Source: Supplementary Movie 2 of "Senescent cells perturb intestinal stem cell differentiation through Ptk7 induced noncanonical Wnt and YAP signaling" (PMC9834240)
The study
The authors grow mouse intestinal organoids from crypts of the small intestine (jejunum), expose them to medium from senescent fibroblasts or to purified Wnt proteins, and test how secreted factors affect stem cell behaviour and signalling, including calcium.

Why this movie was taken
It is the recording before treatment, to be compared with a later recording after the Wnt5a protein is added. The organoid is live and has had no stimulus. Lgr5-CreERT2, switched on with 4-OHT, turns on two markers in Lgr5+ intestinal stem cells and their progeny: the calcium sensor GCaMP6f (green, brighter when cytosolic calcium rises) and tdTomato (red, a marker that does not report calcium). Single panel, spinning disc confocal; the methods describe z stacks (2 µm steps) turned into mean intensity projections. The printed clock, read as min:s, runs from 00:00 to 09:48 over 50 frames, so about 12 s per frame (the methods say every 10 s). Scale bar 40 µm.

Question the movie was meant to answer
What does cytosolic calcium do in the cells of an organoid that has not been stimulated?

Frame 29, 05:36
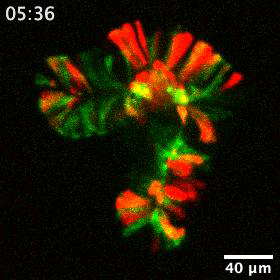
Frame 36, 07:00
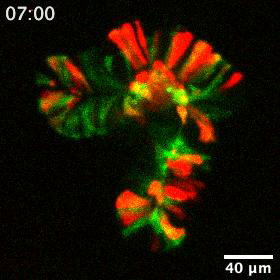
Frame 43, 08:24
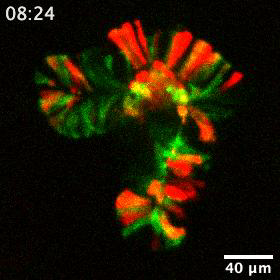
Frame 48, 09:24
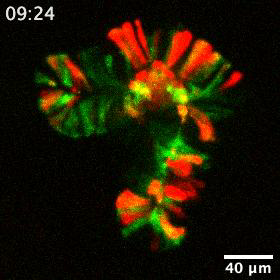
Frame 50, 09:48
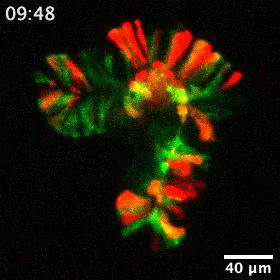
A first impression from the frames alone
At least four bud-tip cells raise calcium together across the interior without a stimulus. Seen: GCaMP6f is near rest at 09:12, about 1.6- to 2.6-fold higher in at least four profiles at 09:24, and mostly recovered by 09:36, while the tdTomato outlines barely move. Earlier pulses involved one or two cells. Established: ATP and gap junctions can link calcium between epithelial cells. Inference: cells on opposite walls are not lateral neighbours in this view, so a signal in the shared lumen is an attractive cause. Coupling around the bud tip, out of view in the projection, is equally possible. If it is common, synchrony at rest would affect how a multicellular response after Wnt5a is read.

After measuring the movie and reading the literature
Resting gut-organoid cells flash calcium together around the lumen
In one untreated mouse gut organoid, five separate spots around the narrow cavity of one bud (three strong, two weak) brightened for calcium in the same 12-second frame, mainly at the cavity-facing ends of cells, and were back near rest in the next frame; it was seen once.

First, what is missing. The cause of this event cannot be tested here: frames are 12 s apart, only projections exist, and no drug was used. The event was seen once, in one bud, and in neither of the two other movies.

In this unstimulated organoid cells mostly pulse alone: the detector finds 18 events, and no frame but one holds more than one event within about 25 um. The exception is 09:24, when five sites around the lumen of the left bud rise in one frame: three strong (2.7, 2.8 and at least 1.6 times the previous frame) and two weak (1.4). All are near their previous level a frame later. The red marker is still and other labelled tissue stays flat. Shifting each site's events in time reproduced such a group in 0 of 5,000 trials, and in 2 of 5,000 with a stricter area; a second detector agrees.

The spots are very likely separate cells. Dark gaps divide the strong ones, and four of five sites pulse alone at other times in this movie or, after correcting an 8 px offset, in Movie 3. Cell borders are not marked, so the count of cells remains an estimate.

All five sites rise at their lumen-facing end, with little basal change. I first took this as support for a luminal signal. The check weakened it: lone pulses of A, D and E are confined in the same way. What does differ is recruitment. The large wave after Wnt5a fills D and E along most of their length, but leaves A and B, the strongest resting responders, out. That is one wave compared with one event.

A shared luminal or apical cue and lateral spread around the bud tip are now about equally likely. Facing walls alone do not decide, since they join out of the plane.

The authors call resting activity variable without an obvious pattern. Fig. 5d shows small untreated rises near 9.4 min, probably this event, and multi-cell peaks after Wnt5a. Supplementary Figs 4 and 5 do not address synchrony. The nearest paper I opened reports basal ADP-P2Y1 calcium signalling in human enteroids. What remains new is one small lumen-end cluster in a resting mouse bud. It deserves fast single-plane imaging and a count over many organoids before any mechanism is proposed.

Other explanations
(1) Lateral spread by gap junctions or basolateral nucleotides around the bud tip, out of view: 0.36. For: walls join above and below the plane; the same organoid carries spreading flashes after Wnt5a. Against: unresponsive labelled cells lie between or beside responders, and the Wnt5a wave recruits a different set (D, E strongly; not A, B). Not excluded.
(2) One hidden cell or tilted rosette giving several spots: 0.1 for all spots being one cell. For: mean projection; A coincides with a red spot separate from the green body behind it. Against: 4 of 5 sites act alone; gaps are dark; spots reach 31 um apart. Tilted cells could still explain the short lumen-end footprints without removing synchrony.
(3) Independent pulses coinciding: <0.01 for the group of five; weak D or E alone could be coincident with the strong three.
(4) Focus, motion, flicker, compression: <0.02.
(5) Damage, extrusion or phototoxic release as the trigger: about 0.1, overlapping with the main reading and rival 1. No extruding cell was identified; the movie ends two frames later.

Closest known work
Nearest opened: PMC7891116, commentary on Chang-Graham et al. 2020 (Science, original not opened): ADP/P2Y1 intercellular calcium waves in rotavirus infection; says human jejunal enteroids use ADP-P2Y1 calcium signalling under basal conditions. Same: intercellular calcium signalling in intestinal epithelium without added stimulus. Left as new: a single small lumen-end cluster in a resting mouse Lgr5-lineage bud.
PMC11740935 (opened in passages): intercellular waves counted relative to mock in MA104 cells and human jejunal organoid monolayers; P2Y1 inhibition blocks them. Differs: infection, flat culture.
PMC10790754 (opened in passages): IP3R needed for the waves; mock cells showed no strong events; monolayers of kidney lines.
PMC9834240 (source, opened): same recording; plots it, does not name synchrony.
PMC9499537 (listing only, a check, not opened): ERK waves from apoptotic cells in human colonic monolayers. PMC6312409 (listing only, a check, not opened): periodic gap-junction-dependent calcium waves in adult cochlea.

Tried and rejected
Focus or drift; bleed from one source; chance; persistent coupling among the five sites (none); similar clusters in Movies 1 and 3 (none above chance, a check, though the detector finds the Movie 3 flashes). Same-frame pairs in the left bud do occur in Movie 3 with a looser detector (f14, f15, f22), and pairs overall are not above chance (P 0.22). My earlier claim that lumen-end confinement distinguishes this event is dropped, because lone pulses of A, D and E share it. My earlier use of A at Movie 3 f45, and of C at f36 as a clear rise, is dropped because of the 8 px offset. Across all small events lumen-side position is mixed: 3 of 4 lone events in Movie 2, 4 of 5 sites at f48; the 6 of 13 for Movie 3 was not offset-corrected in x. Onset order and wave speed are not measurable.

